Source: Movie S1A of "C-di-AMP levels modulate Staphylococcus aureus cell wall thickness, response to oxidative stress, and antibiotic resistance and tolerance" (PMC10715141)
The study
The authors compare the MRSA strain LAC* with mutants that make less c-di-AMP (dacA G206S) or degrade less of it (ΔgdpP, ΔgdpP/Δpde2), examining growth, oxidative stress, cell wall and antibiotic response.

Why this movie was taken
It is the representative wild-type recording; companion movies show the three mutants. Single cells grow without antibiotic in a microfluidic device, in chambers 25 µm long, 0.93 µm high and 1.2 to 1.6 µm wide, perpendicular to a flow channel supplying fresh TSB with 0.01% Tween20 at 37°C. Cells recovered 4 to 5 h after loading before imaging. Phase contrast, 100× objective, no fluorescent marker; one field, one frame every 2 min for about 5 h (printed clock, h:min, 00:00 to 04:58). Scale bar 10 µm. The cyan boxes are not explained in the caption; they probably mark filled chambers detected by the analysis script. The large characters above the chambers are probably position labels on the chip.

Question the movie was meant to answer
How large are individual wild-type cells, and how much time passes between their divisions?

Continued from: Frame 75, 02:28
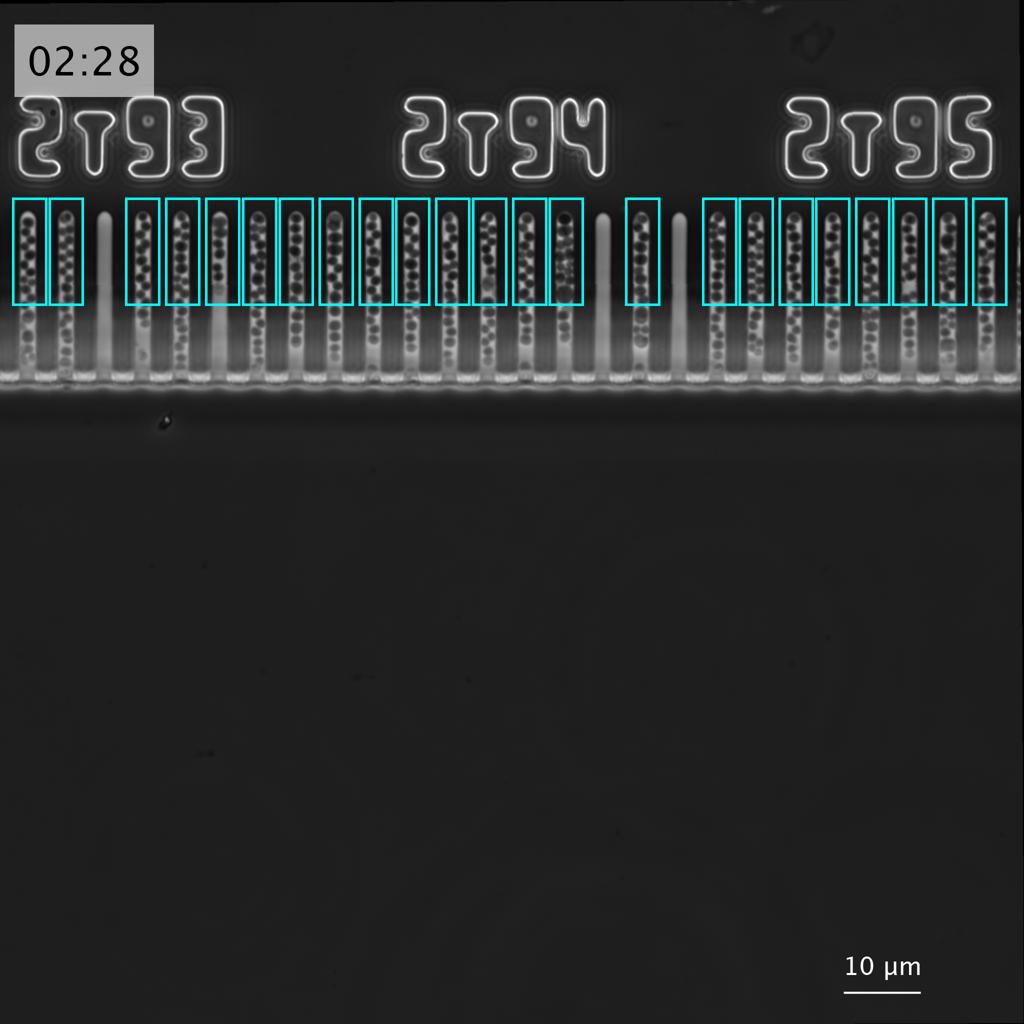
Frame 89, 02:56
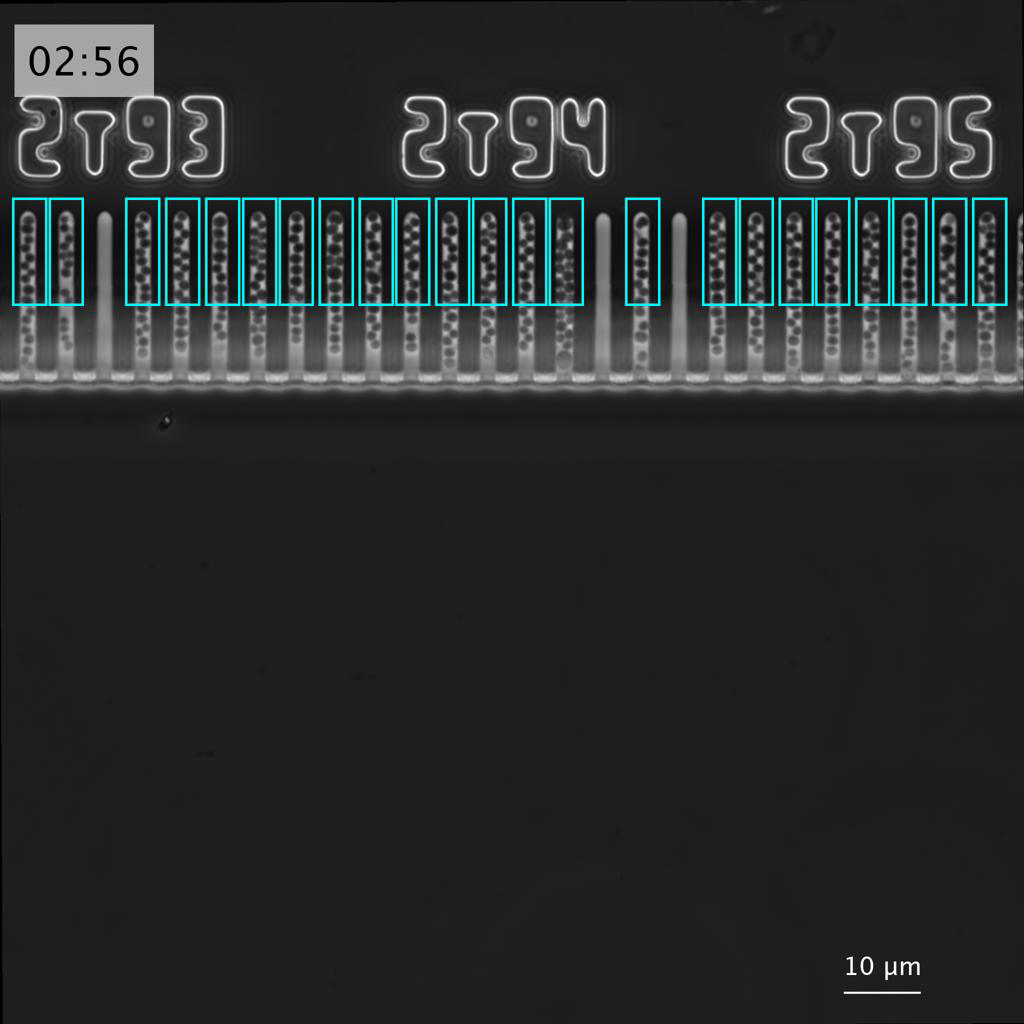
An oversized wild-type cell is driven almost to its chamber mouth by the growth behind it. In the last occupied chamber beneath 2T94, the undivided cell, about 2 µm or more across, moves from about 11 to 19 or 20 µm between 02:28 and 02:56, while the cells behind crowd two or three abreast and obscure the closed end. Similar crowding appears in the isolated chamber from 02:32, behind enlarged cells nearer its mouth, and gives way at 02:54 to looser, distinct cells. Release of the packing probably explains both appearances.

The flushed chambers have nearly refilled. The file at the right end of the 2T93 group reaches about 17 µm, and the rightmost complete one reaches its mouth, so further births there mean exits.

Two innermost cells are lost. In the first chamber beneath 2T94, the closed end holds only a pale remnant by 02:38, after a dark cell there shrinks or splits at 02:36. In the second chamber from the right, the innermost cell shrinks at 02:50 and turns pale at 02:52. Both are probably lysis. At 02:42 a dark body outside a chamber beneath 2T95 may be an expelled cell or one drifting past.

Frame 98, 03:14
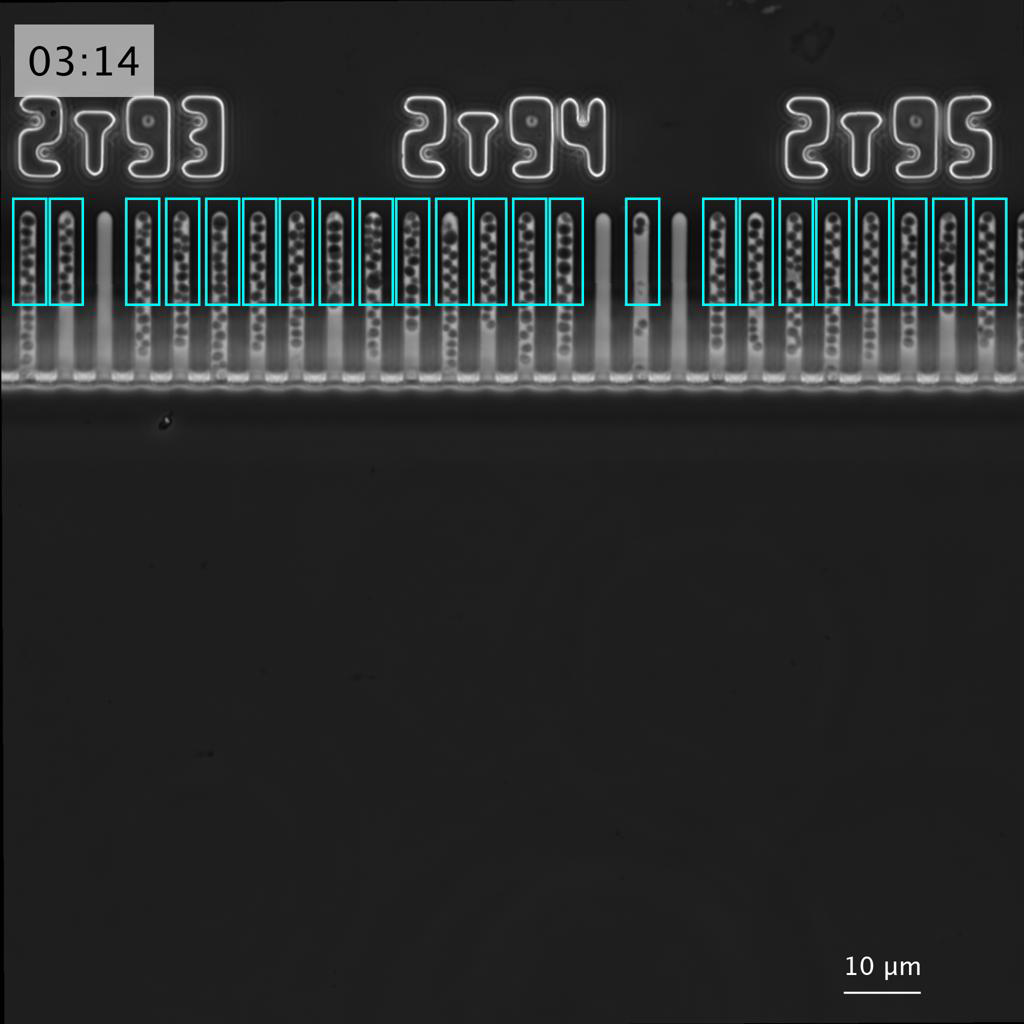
The wild-type cells behind the oversized plug are released. In the last occupied chamber beneath 2T94, that cell has left by 02:58, and by 03:02 the crowded, faint bodies are large, distinct cells in nearly single file, with a pale remnant at the closed end. Relief of crowding, rather than eight minutes of enlargement, explains the change.

The isolated chamber empties at almost the same time. Its file breaks up after 02:56, and by 03:00 one dark founder, about 1.4 µm long before it divides, sits alone at the closed end. At 03:10 it separates into two daughters, an unambiguous division. A few outer cells remain by 03:14, with faint wisps between that look like debris.

The second chamber from the left, one two chambers left of the 2T94 label and the second from the right also lose outer cells, leaving roughly 12 to 13 µm of population.

In the second chamber beneath 2T94, a cell near the closed end fails to divide and enlarges from about 1.6 µm at 03:06, while the cells beyond it split normally. Elsewhere, innermost cells keep dividing, for example at 03:10 in a chamber beneath 2T95.

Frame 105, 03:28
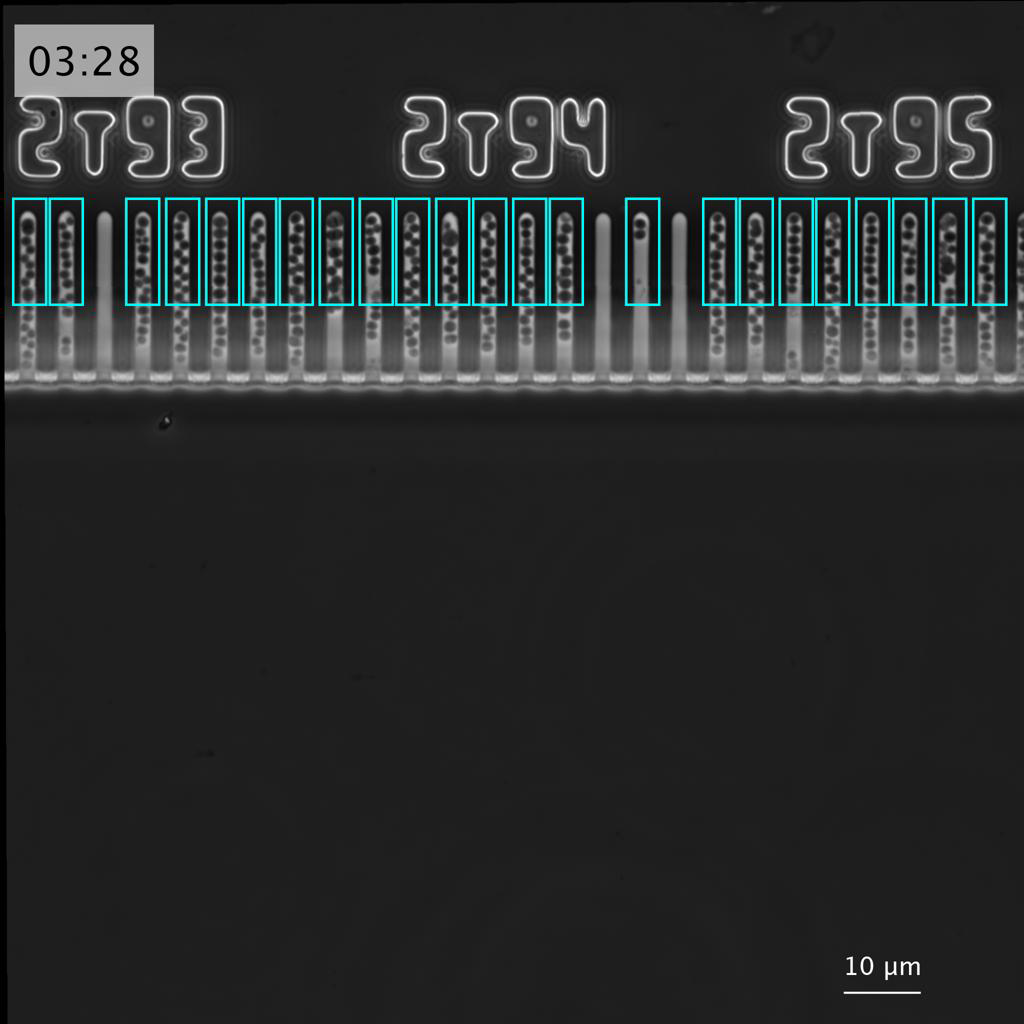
The wild-type founder's daughters are now growing side by side, which makes the isolated chamber the clearest lineage in the field. Both enlarge steadily at the closed end and remain unsplit at 03:28, eighteen minutes after their birth. The last dark outer cells of that chamber are swept out by 03:20; faint, small wisps remain about 10 µm from the closed end, probably debris.

Single divisions continue elsewhere. At the right end of the 2T93 group, the large innermost cell separates into two at 03:24. The shortened file two chambers left of the 2T94 label barely lengthens, from about 12.5 to 13 µm, although some large cells give way to smaller ones. Splitting adds number without adding volume, but so little extension also suggests slow growth or tighter packing there.

The other two shortened files, second from the left and second from the right, extend from about 12 or 13 to 18 or 19 µm. Growth should add only about 45% in 14 minutes, so gaps and spacing may contribute.

In the second chamber beneath 2T94, the undivided cell near the closed end swells past 2 µm while its outer neighbours keep dividing.

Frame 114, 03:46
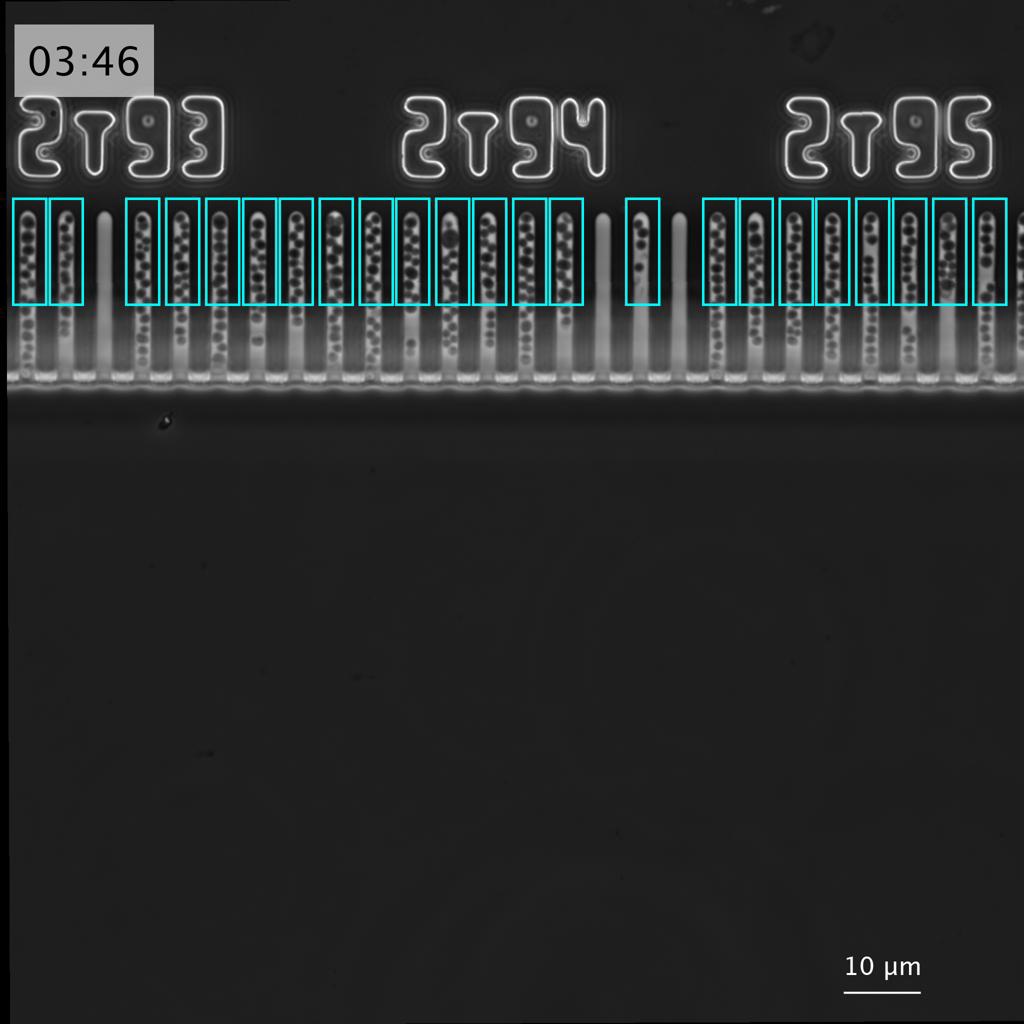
The isolated wild-type lineage completes its next generation in view. The founder's outer daughter separates at 03:30 and its inner sister at 03:36, 20 and 26 minutes after both were born at 03:10. Sisters therefore differ by several minutes under the same conditions, as expected from natural variation in growth and septation. The four granddaughters stay in the inner part of the chamber, the outermost drifting a few micrometres away by 03:44.

The retained file two chambers left of the 2T94 label expands again, from about 13 to 19 µm in 18 minutes. Growth could account for most of that, although the front moves unevenly, so spacing also contributes.

Export continues. The second file from the right, nearly rebuilt at 03:28, is back to about 11 µm by 03:40. A dark body near the mouths in that region at 03:44, gone by 03:46, may be expelled cells. A new gap in the rightmost file shows continued sliding.

In the second chamber beneath 2T94, the swollen cell remains a single smooth body above 2 µm, while cells just beyond it split around 03:42.

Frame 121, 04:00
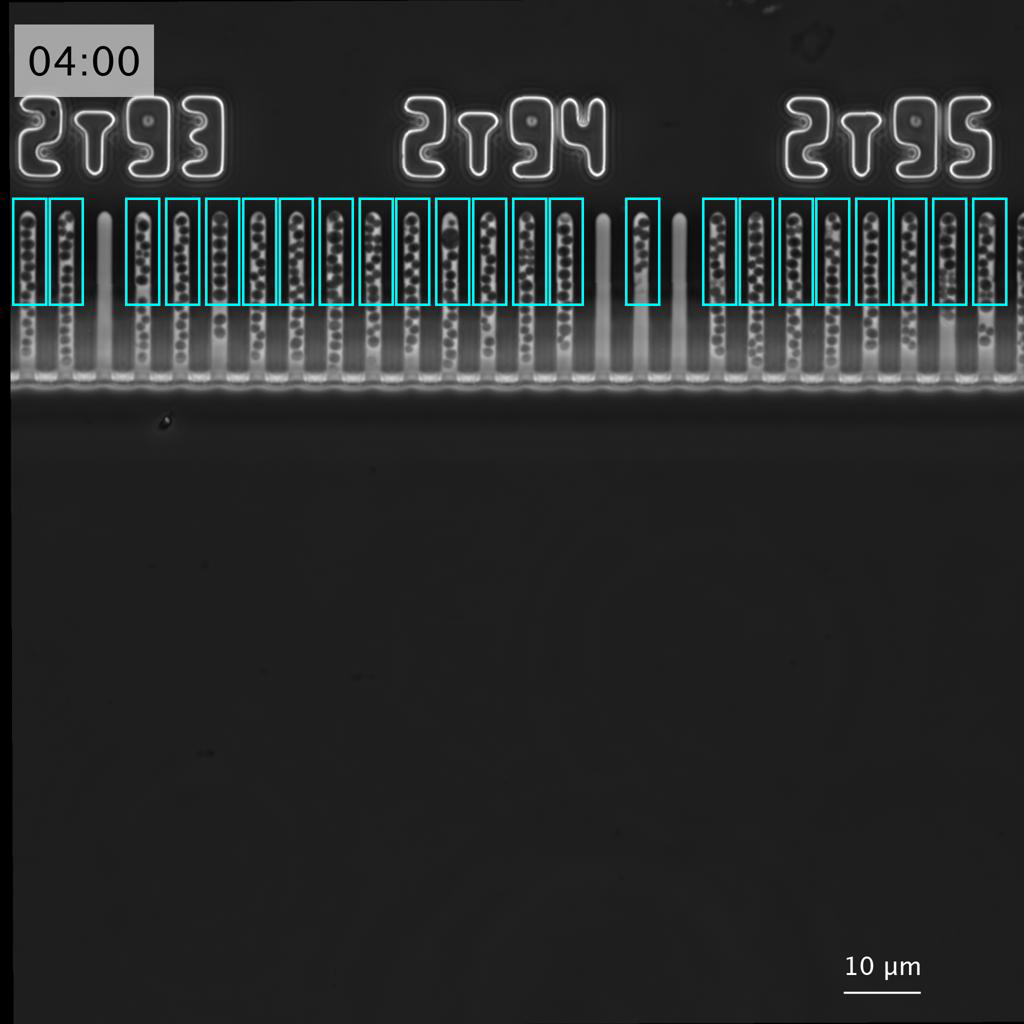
The isolated wild-type lineage goes from four cells to seven. One granddaughter separates at 03:56 and two more at 04:00, 24 to 30 minutes after their births, while the innermost, which looked smallest of the four, has not yet split. Smaller newborns probably need longer to reach division size.

Outward expansion elsewhere is interrupted by abrupt losses. In the fifth chamber after the left-hand empty one, the file lengthens from about 15 to 19 µm, a gain of roughly a third, within what 14 minutes of growth allows. Two chambers nearer that empty one, a file near its mouth through 03:56 ends a few micrometres deeper by 03:58, so its outer cells probably washed out. A dark body outside the leftmost mouth at 03:56, gone by 03:58, may be an expelled cell.

In the second chamber beneath 2T94, the undivided cell has swollen to about 2.5 µm and fills the width of its chamber. Its smooth, round outline fits one oversized cell better than a cluster. In the fourth chamber after the left-hand empty one, the innermost cell shrinks abruptly to a small dark body at 03:48, probably through sudden damage; it does not regrow by 04:00.

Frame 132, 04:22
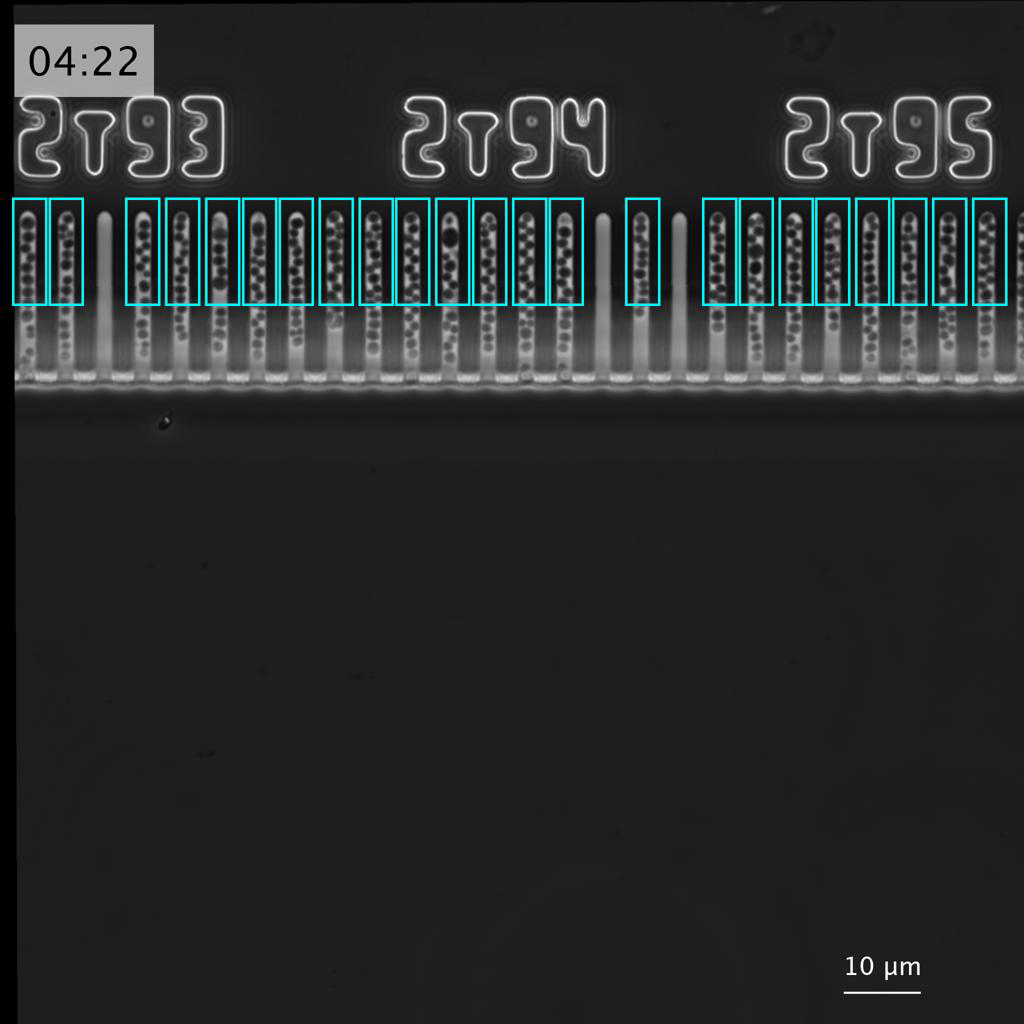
The isolated wild-type lineage grows from seven cells to about eleven, and its file reaches about 13 µm. Cells born at 04:00 split again at 04:20, while the slow innermost cell finally divides at 04:22, 46 minutes after its birth. Timed intervals in this family therefore run from 20 to 46 minutes, most between 20 and 30.

The oversized cell beneath 2T94 changes abruptly: at 04:10 it darkens and contracts by about a tenth along the chamber, then slowly pales again. Sudden loss of water or turgor would do this, but it remains unsplit and intact in outline. In the fourth chamber after the left-hand empty one, another undivided cell near the closed end is enlarging.

At the right end of the 2T93 group, the large innermost cell turns pale within one frame at 04:18 and stays pale, so it has probably lysed, while the enlarged cell beside it remains dark or grey.

Export continues: two files near 2T95 and one left of 2T94 end deeper, while the second from the right regrows from about 14 to 18 µm. At 04:14 dark bodies sit outside two mouths, one belonging to an empty chamber, so such bodies can drift.

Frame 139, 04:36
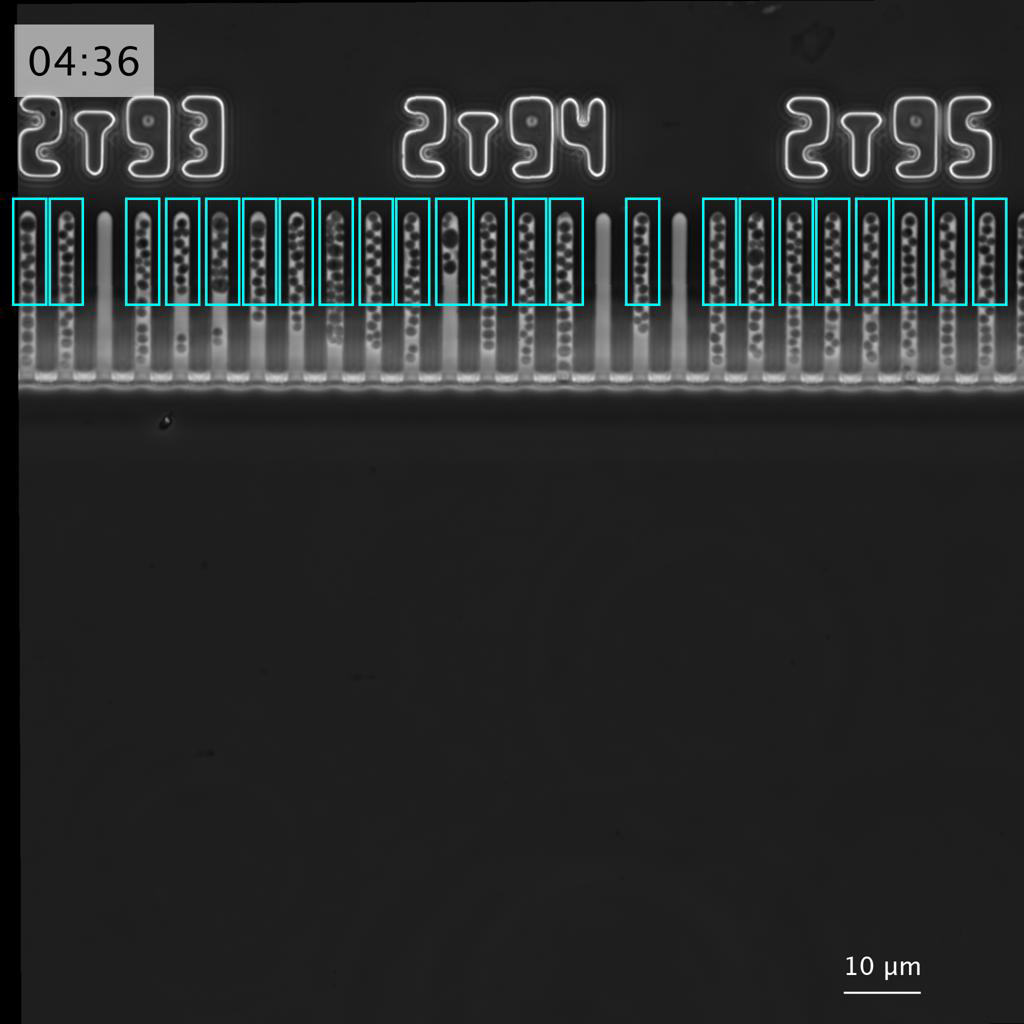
The wild-type population around the oversized cell beneath 2T94 is flushed out. Its outer cells leave between 04:22 and 04:26, too fast for anything but slippage, leaving four bodies: a small cell at the closed end, the oversized one, about 2.4 µm across, then a small cell and a fairly large dark one. The oversized cell probably stays because it is wedged between the walls. At 04:34 the small innermost cell separates into two, so cells beside it are still dividing.

Two shortened files near 2T95 lengthen from about 15 or 16 to 18 and 19 µm, within what 14 minutes of growth allows. The isolated lineage's file reaches about 15 µm and becomes more staggered, so length understates its gain.

Enlarged cells are not confined to one chamber. Two, each about 2 µm or more, lie together in the first chamber left of the 2T95 label, and one near the closed end of the fourth chamber after the left-hand empty one remains undivided.

Nearer 2T93, three adjacent files thin; two retain detached outer cells beyond new gaps, showing slippage.

